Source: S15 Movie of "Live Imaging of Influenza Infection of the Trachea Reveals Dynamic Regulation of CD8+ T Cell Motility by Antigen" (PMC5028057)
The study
The authors set up the trachea of living, anaesthetised, ventilated mice as a site for intravital multiphoton imaging, and follow how CD8+ T cells behave in the tissue on different days of an influenza infection.

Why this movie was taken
It is one of a set of higher-resolution (512p) close-up videos, taken on days 8 and 9 after infection, to look at individual T cells in more detail; this one is day 9. C57BL/6 mice received spleen cells from OT-I x GFP donors, then were infected intranasally with influenza A/HK/X31-OVA-I, which carries the OVA peptide the OT-I cells recognise. Green is GFP in the transferred OT-I CD8+ T cells. The collagen second harmonic signal has been removed, so other tissue is not shown. Single panel; the printed clock runs from 00:00:00 to 00:24:54 (about 25 min). Scale bar 10 µm. The frame interval and whether the view is a projection are not stated for this movie.

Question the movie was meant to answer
What do individual CD8+ T cells do in the infected trachea on day 9, in position, shape and contact with their surroundings?

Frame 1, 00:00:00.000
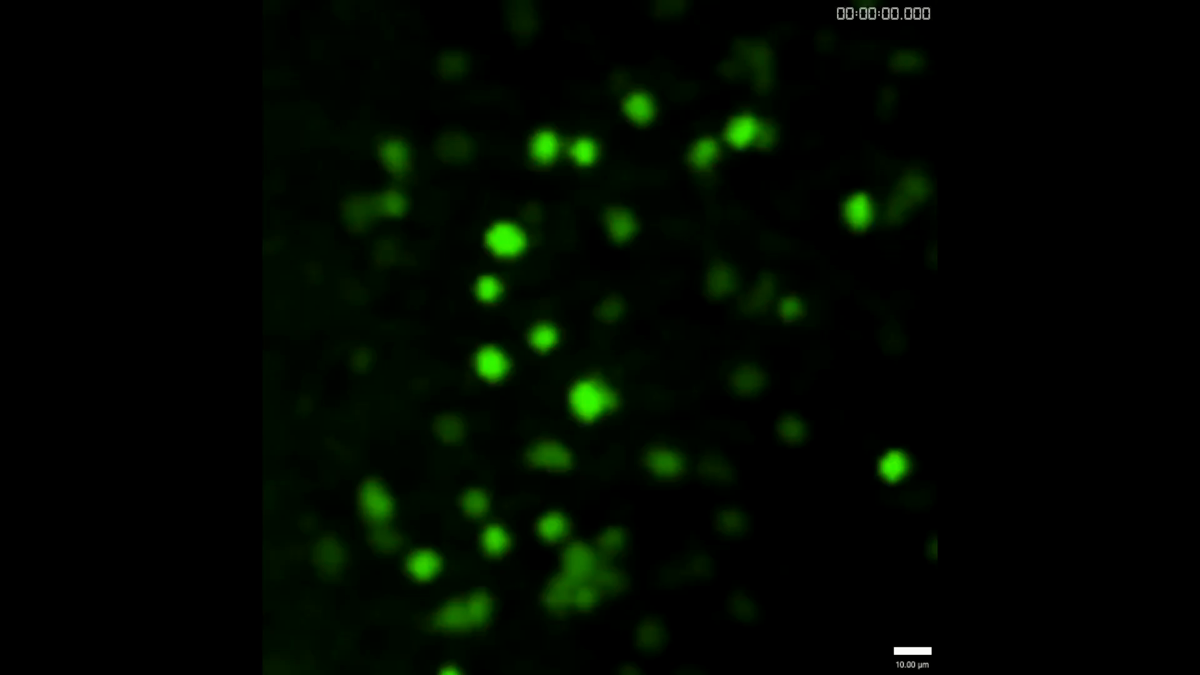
The airway wall on day 9 holds a dense population of OT-I effector CD8+ T cells: about fifty GFP-positive cells lie within a field under 200 µm wide. Each carries the same T-cell receptor, specific for an OVA peptide presented on MHC class I (H-2Kb), which cells infected with this virus can display. In influenza generally, such cells are primed and multiply in draining lymph nodes, leave the blood in the inflamed airway, and crawl through the mucosa by actin-driven amoeboid movement. They pause to form contacts when they meet antigen, and kill infected cells with perforin and granzymes or through death receptors. By day 9 virus has usually just been cleared from the trachea in this model (PMC7444504), so antigen is probably scarce, and the movie asks whether the cells still search, or stop and hold contacts.

Most cells here are compact and round, about 8–11 µm across, with a few elongated, as polarised crawlers would be. Most stand apart, but some sit in pairs and several form one tight group, which could mean mutual contact, a shared target or niche, or merely overlap in depth. Dim cells probably lie deeper or out of focus, though GFP content may also vary. Epithelium, vessels and antigen-presenting cells are unlabelled, so contacts with them cannot be seen, and roundness alone does not show arrest.

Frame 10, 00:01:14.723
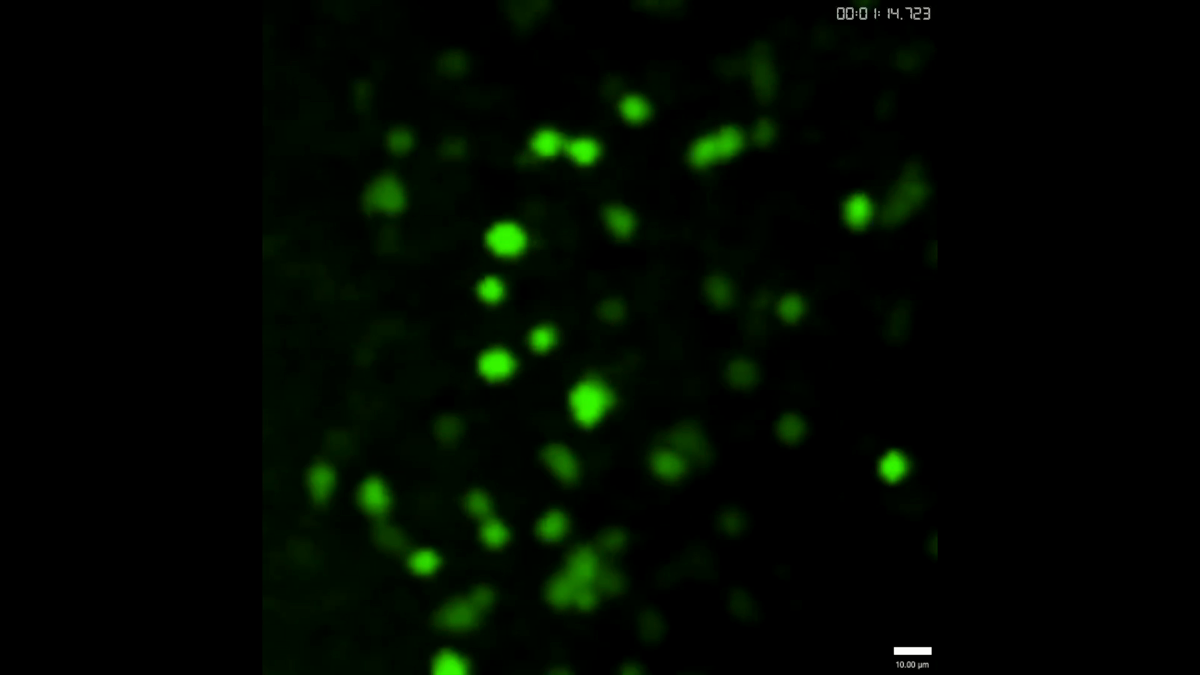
The OT-I population splits here into many cells that hold their place and a few that crawl. Most of the round cells, and the tight group, stay within about 1–2 µm over 75 seconds. Because these neighbours stay fixed, the larger shifts are the cells' own motility rather than tissue drift.

Near the top, one bright T cell leaves its dim neighbour and moves about 5–6 µm to press against another, roughly 4–5 µm/min. Below the centre, a faint cell appears to come alongside a brighter one, and a nearby elongated cell turns its long axis, as a crawler does when it re-forms its leading edge. At the lower left, a dim oval cell vanishes while a brighter one appears about 20 µm away. One cell crawling at about 16 µm/min would explain both changes, as would one cell sinking while another rises.

The stationary cells still change outline slightly, so they are probably alive and probing, perhaps held by antigen or adhesion, which this label cannot distinguish. The route between these two time points was not recorded, so brief contacts could be missed.

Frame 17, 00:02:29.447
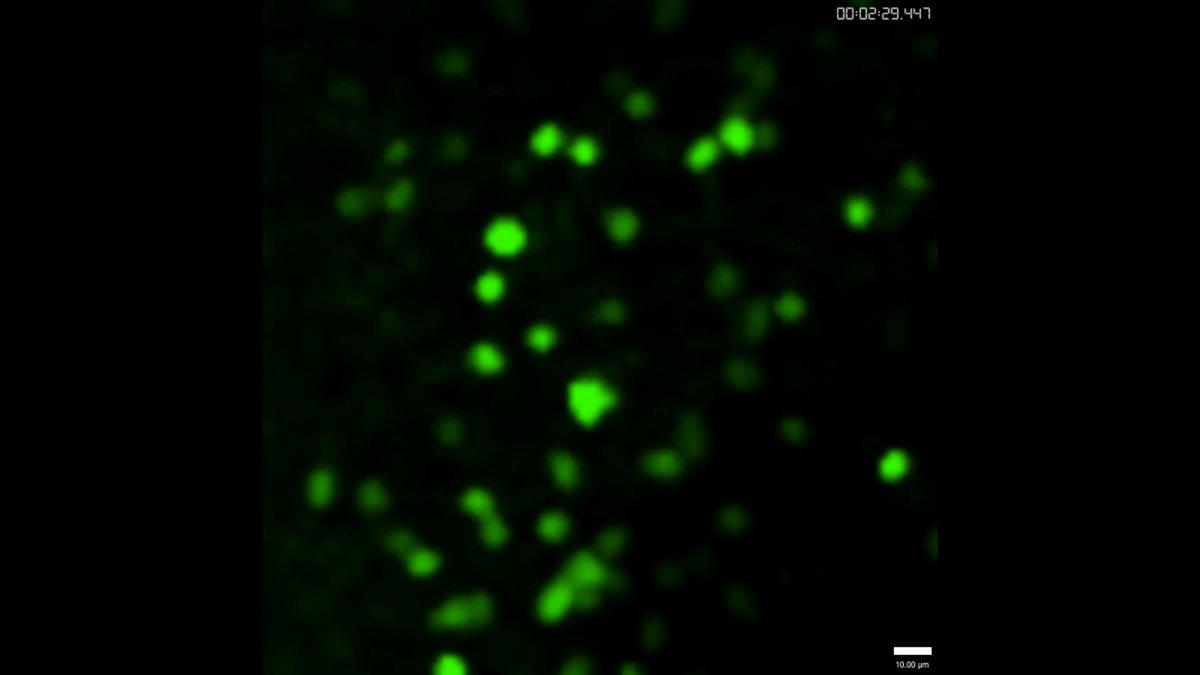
The OT-I cells are still mostly anchored, but some contacts between the few mobile cells prove short-lived. In the close-set pair near the top, one T cell, apparently the one that had just pressed against its neighbour, backs off about 4 µm (roughly 3 µm/min) toward the dim cell on its other side. The pair, which had looked fused, is now two distinct cells that barely touch. That favours a passing encounter over a stable junction, whereas the nearby bright pair stays side by side. From above, a dim T cell stretches down to touch the one that backed off.

At the upper left, two cells that stood side by side at the start, and had merged into one broad shape 75 seconds ago, are again separate, about 12 µm apart. Overlap and parting of the same two cells explains this without division. Near the right edge, a cell stretched to about 17 µm draws in to a compact body at one end, leaving a faint trailing strand, as when myosin contraction pulls in a crawler's rear.

In the tight group, one cell elongates and brightens without leaving. Cells that brighten or dim in place probably shift in depth, so flat displacement may understate motility.

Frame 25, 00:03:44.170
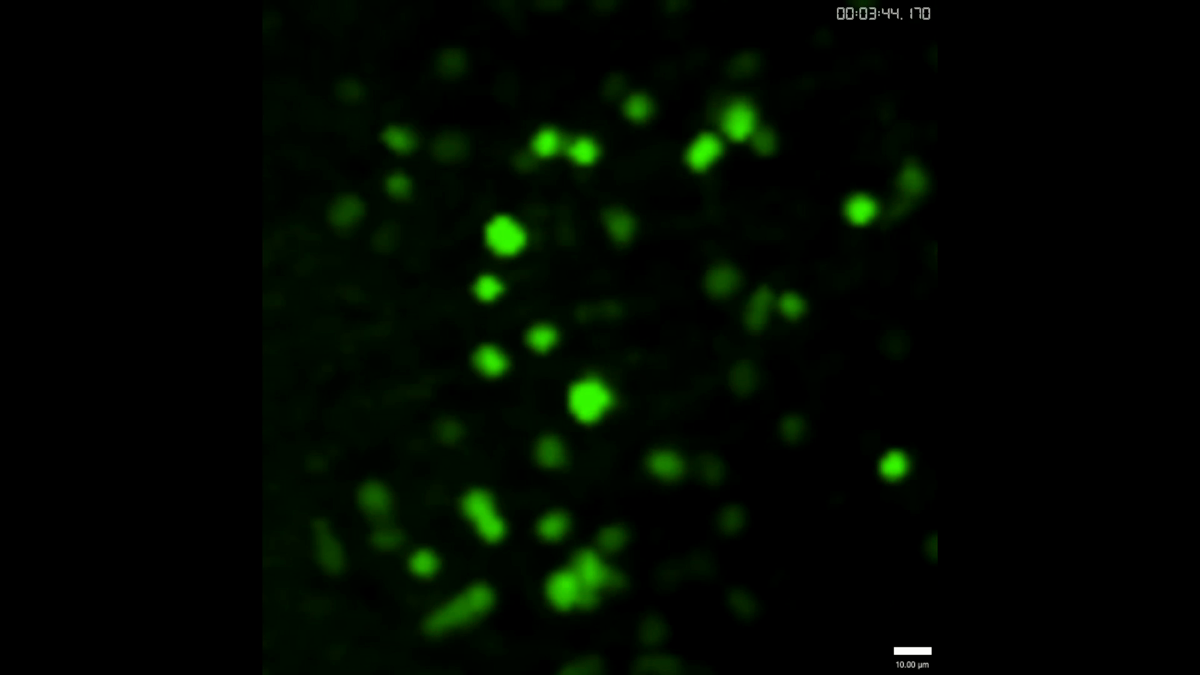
The OT-I population stays mostly anchored, but its motile minority is busiest toward the lower left, where contacts between T cells keep turning over. A dim cell there leaves its brighter partner and now lies under another T cell. Next to them, a faint, stretched cell lies about 16 µm beyond where an oval one stood. If it is the same cell, it crawled at roughly 13 µm/min, back to the site that emptied after the start, otherwise two cells exchanged depths. Below the centre, the faint neighbour of an oval cell has apparently slipped about 10 µm back to where it first stood.

Shape follows these changes. A two-lobed body near the bottom becomes a smooth rod about 20 µm long, a polarised crawler or two aligned cells. In the lower left a bright T cell and its dimmer neighbour, 11 µm apart at the start, now join, their centres about 7 µm apart. The elongated member of the tight group rounds up without leaving.

Near the top, the T cell that had backed off moves a further 3 µm from its neighbour, supporting a passing encounter, whereas the other bright pair still holds. The dim cell from above now overlaps its far flank. Near the right edge, the trailing strand persists, so rear retraction was not completed as I suggested.

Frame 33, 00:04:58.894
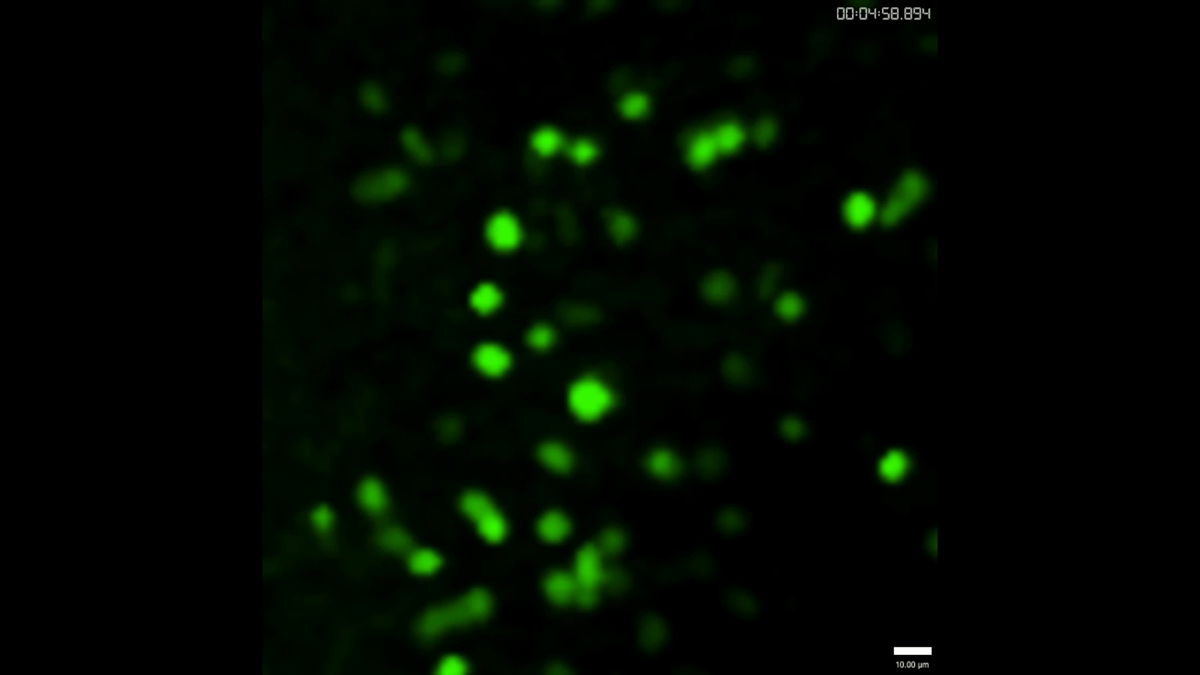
Most OT-I cells stay anchored, while the motile minority now shows repeated, reversible contacts. Near the top, the T cell that had backed off returns about 5 µm (roughly 4 µm/min) and presses against the same neighbour. This weakens my "passing encounter" reading: it may be shuttling locally, perhaps around shared antigen or a chemokine source, though neither is visible. The other bright pair still holds.

Near the right edge, the compact cell has stretched along its faint strand into a rod about 17 µm long, its tip close to a stationary round cell. The strand was thus probably a retained protrusion rather than the retracting rear I proposed.

Motility also appears at the upper left, where round cells give way to elongated ones; one rod stands where two cells flanked the spot, so its identity is uncertain. At the lower left, a stretched cell has apparently advanced about 8 µm and rounded up, leaving a faint tail, while a dim cell stretches to meet a stationary neighbour.

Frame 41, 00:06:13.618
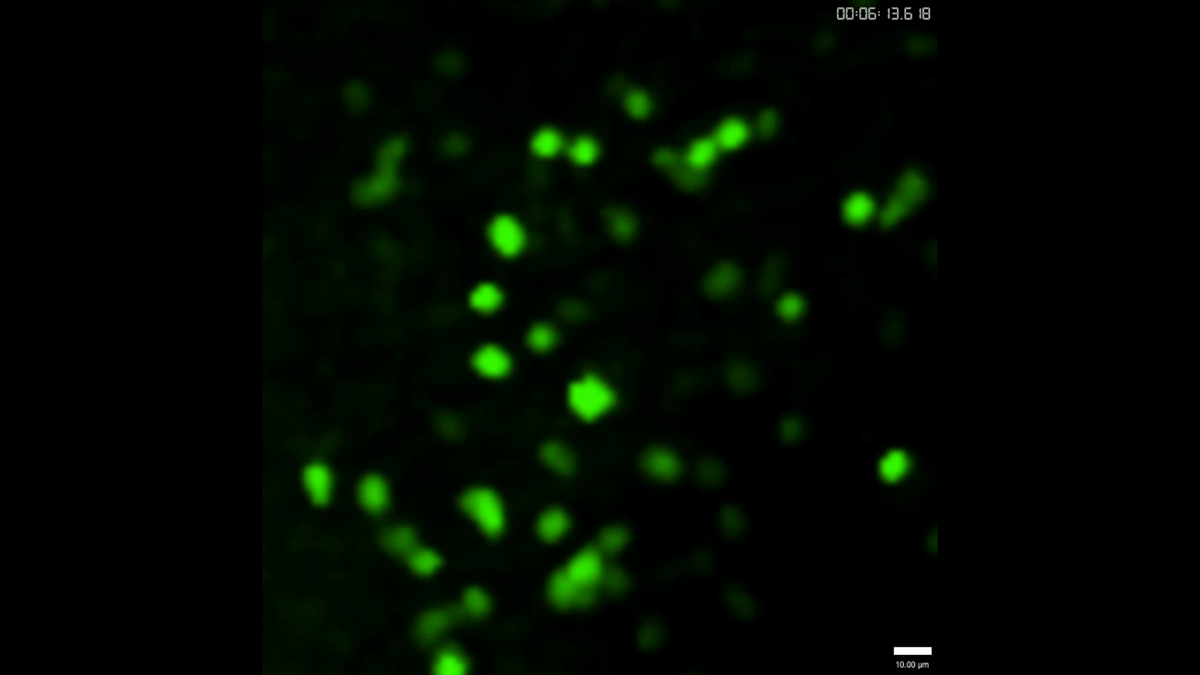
The motile OT-I cells keep rearranging their contacts while most of the population stays anchored. At the lower left, the T cell with the faint tail advances about 9–10 µm away from it (roughly 8 µm/min), becoming brighter and elongated along its path. This supports its identity as an amoeboid crawler, with actin probably driving the front and myosin pulling in the rear. Nearby, the bright T cell that had joined a dimmer neighbour moves farther onto it, so the two now look like one elongated body.

At the upper left, the thin rod-shaped cell shifts about 5 µm and meets its oval neighbour end to end, though overlap in depth could look the same. The long rod near the bottom narrows into two bodies with a faint bridge, so two aligned cells now seem likelier than one crawler.

Near the top, the shuttling T cell eases about 2–3 µm from its neighbour but still touches it, while a dim cell extends in a curve on the neighbour's far side. A dim cell had been lying over the opposite flank, so it has probably squeezed past the pair. The other bright pair holds. The tight group becomes more compact without dispersing, suggesting local retention with active reshaping.

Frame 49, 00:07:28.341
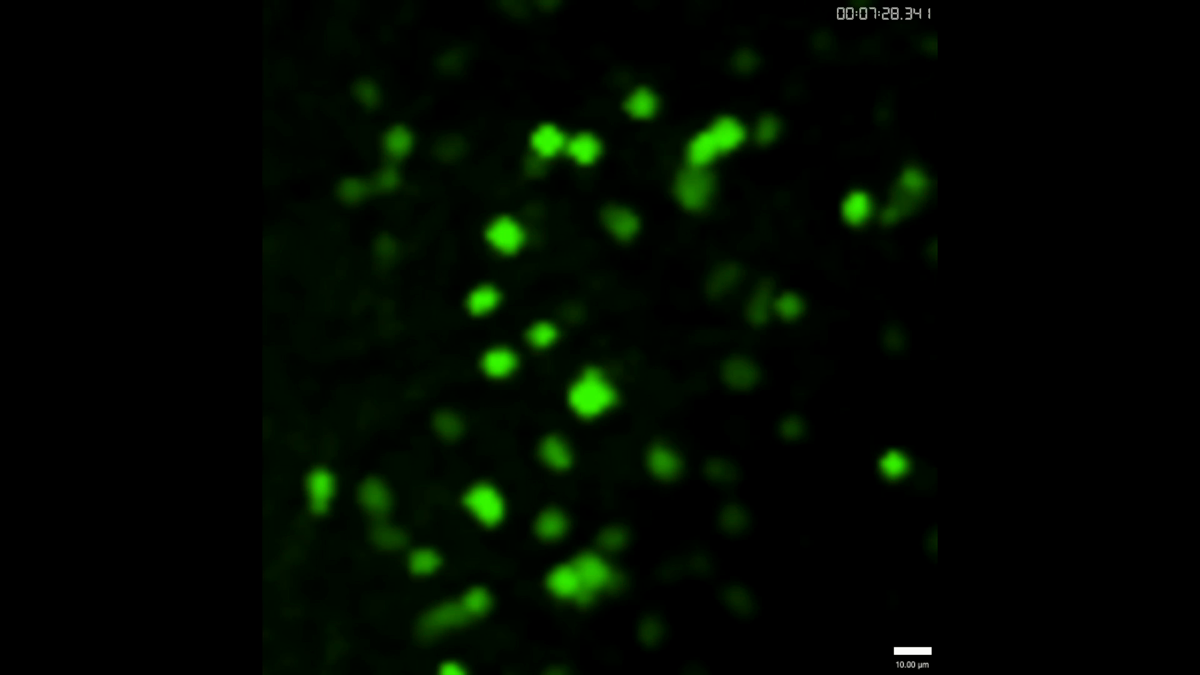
The motile OT-I cells mostly stretch, retract and pause near their neighbours, while the anchored majority still moves no more than about 2 µm. Near the top, the shuttling T cell closes its 2–3 µm gap, so that separation was only a fluctuation. The curved dim cell beside this pair pulls in its side arm and becomes a compact oval about 11 µm long, still against one partner but now wholly on the far side. This fits a crawler that has squeezed past and is drawing in its rear.

To the lower right of this pair, a faint elongated T cell appears to crawl about 8 µm (roughly 7 µm/min) and comes alongside a stationary round cell. By contrast, the lower-left crawler stops and edges back about 2 µm, narrowing at its rear end, so it moves in a stop-and-go way. The two T cells that merged nearby now form one compact, bright body, larger than either was alone.

At the upper left, the end-to-end contact loosens as the rod gives way to a round cell, with two smaller linked bodies nearby. Near the right edge, the rod again gathers into one compact body with a faint strand, consistent with repeated extension and retraction in place.

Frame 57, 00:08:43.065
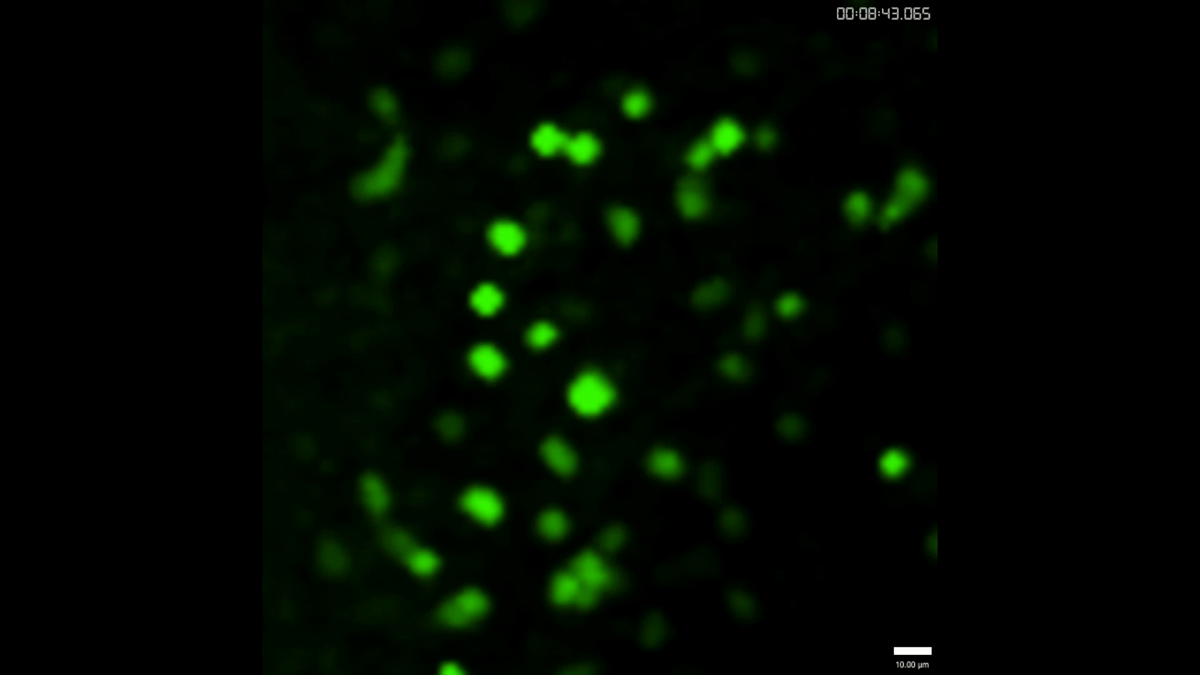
The OT-I cells keep their two behaviours: most hold their place, and a motile minority changes shape and contacts. At the lower left, the crawler vanishes from its spot and a faint body appears about 18 µm away, where a faint cell stood at the start and again at 03:44. The two sites have never both been clearly occupied, so one cell going back and forth (about 15 µm/min here) is likelier than an exchange of depths. Nearby, a faint cell now stretches onto a brighter neighbour.

At the upper left, the round cell and two linked bodies give way to one curved shape about 18 µm long, so the separate bodies may have been parts of one polarised crawler. Another cell comes about 5 µm closer to its tip.

The faint cell that had joined a stationary neighbour moves off about 5 µm, so that contact was brief, whereas the shuttling T cell keeps its neighbour. The dim oval that emerged beside that pair creeps 2–3 µm farther from it. Near the right edge, the compact cell re-extends along its strand, supporting repeated probing in place. The large central cell withdraws a small bump and rounds up, while one supposedly anchored cell shifts about 3 µm, so anchoring is not absolute.

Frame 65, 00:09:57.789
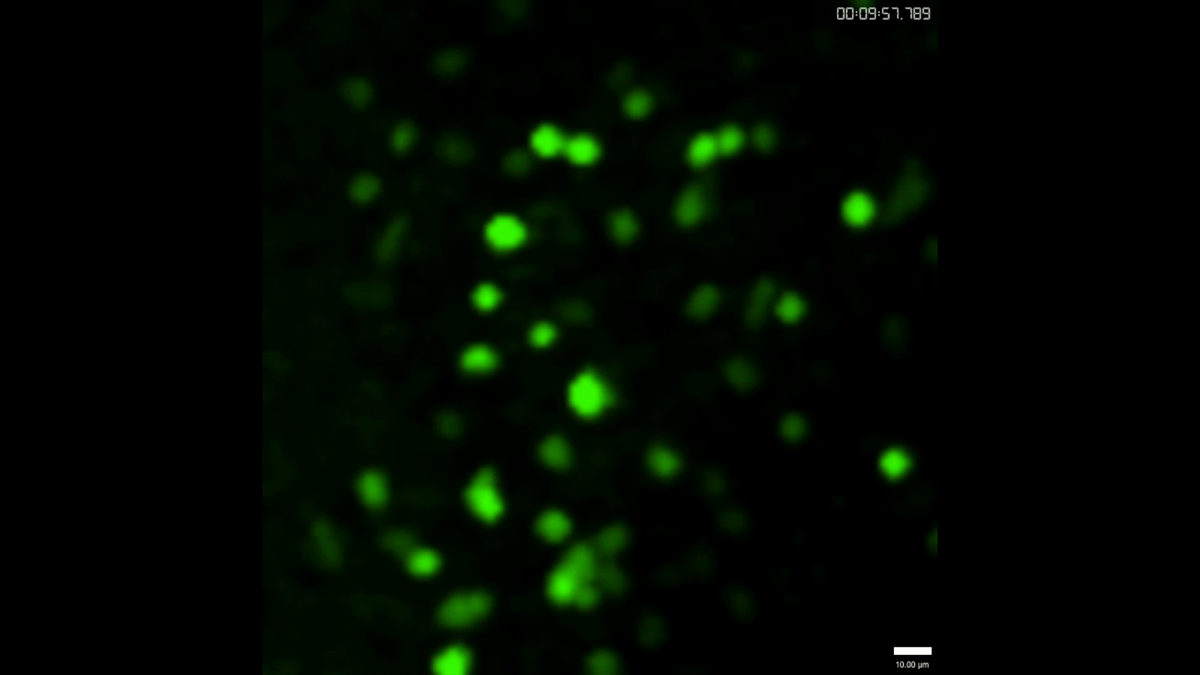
The OT-I motile minority keeps changing shape and partners around a mostly fixed population. At the upper left, the curved body gives way to two round bodies about 17 µm apart, close to its former ends, with no visible bridge. Two T cells meeting end to end now seem likelier than the single crawler I proposed. The cell near its tip has apparently moved off about 8 µm, though identities could have swapped there.

The faint cell that left its stationary neighbour shifts back about 6 µm and stretches alongside it, so that contact is being revisited, like the shuttling cell's. Both bright pairs near the top hold, but the dim oval that passed one of them creeps about 2 µm farther away.

In the lower left, the bright body where two T cells merged extends a blunt lobe about 5 µm long without leaving. This could be a probing protrusion, or the second cell reappearing from beneath the first. Near the right edge, the probing cell fades as its round neighbour brightens; such opposite changes suggest the cells shifted separately in depth, rather than a change in focus.

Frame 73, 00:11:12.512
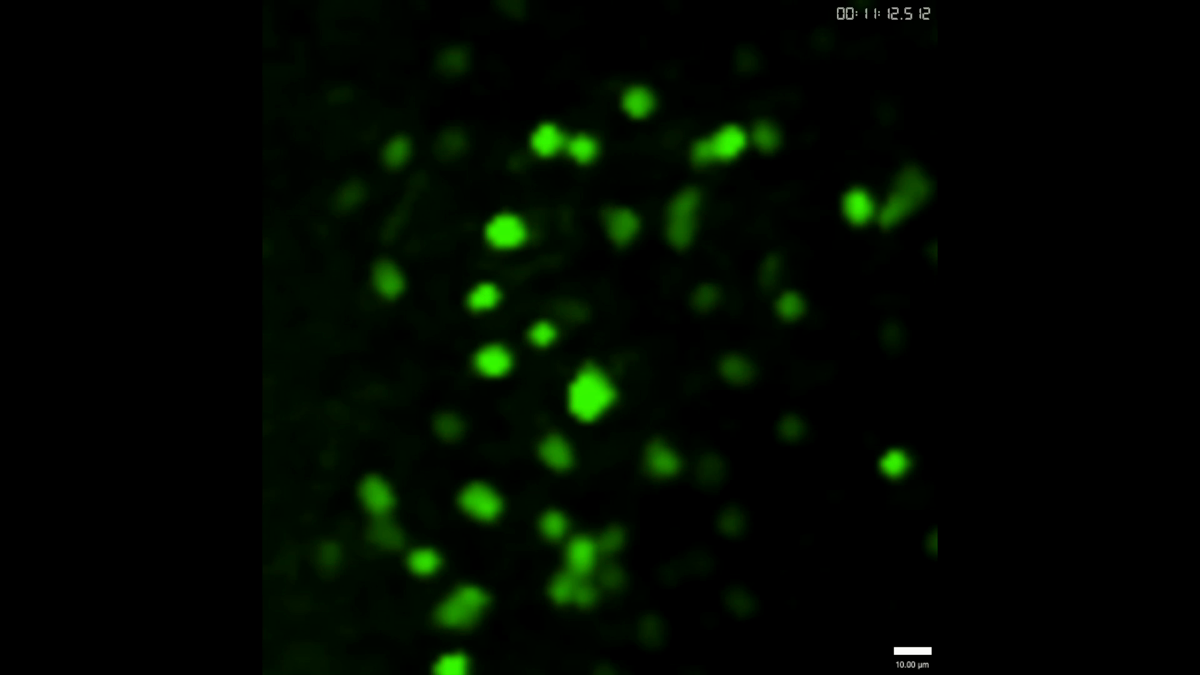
The OT-I population keeps its mostly anchored state, but motility rises along the left side. An elongated faint cell there gives way to a brighter oval about 11 µm away, with a thin strand on the side it would have left. A crawler (about 9 µm/min) with a trailing uropod fits, though a dim cell already near that spot could have risen instead.

The dim oval that squeezed past the pair near the top now stretches from about 11 to 16 µm, its far tip advancing about 6 µm while its rear moves only about 2 µm. It has polarised and is crawling away from the pair.

The two upper-left round bodies shift separately by 3–4 µm without a bridge, supporting two cells. To the right of centre, the faint cell that revisited its stationary neighbour leaves again, about 8 µm, so that contact is repeated but brief. At the lower left, a dim cell swings from one neighbour toward another, while the merged bright body loses its blunt lobe and stays.

The tight group's elongated body resolves into round cells, so its earlier elongation may partly have been overlap. Near the right edge, the probing cell brightens and extends its tip almost to its neighbour.

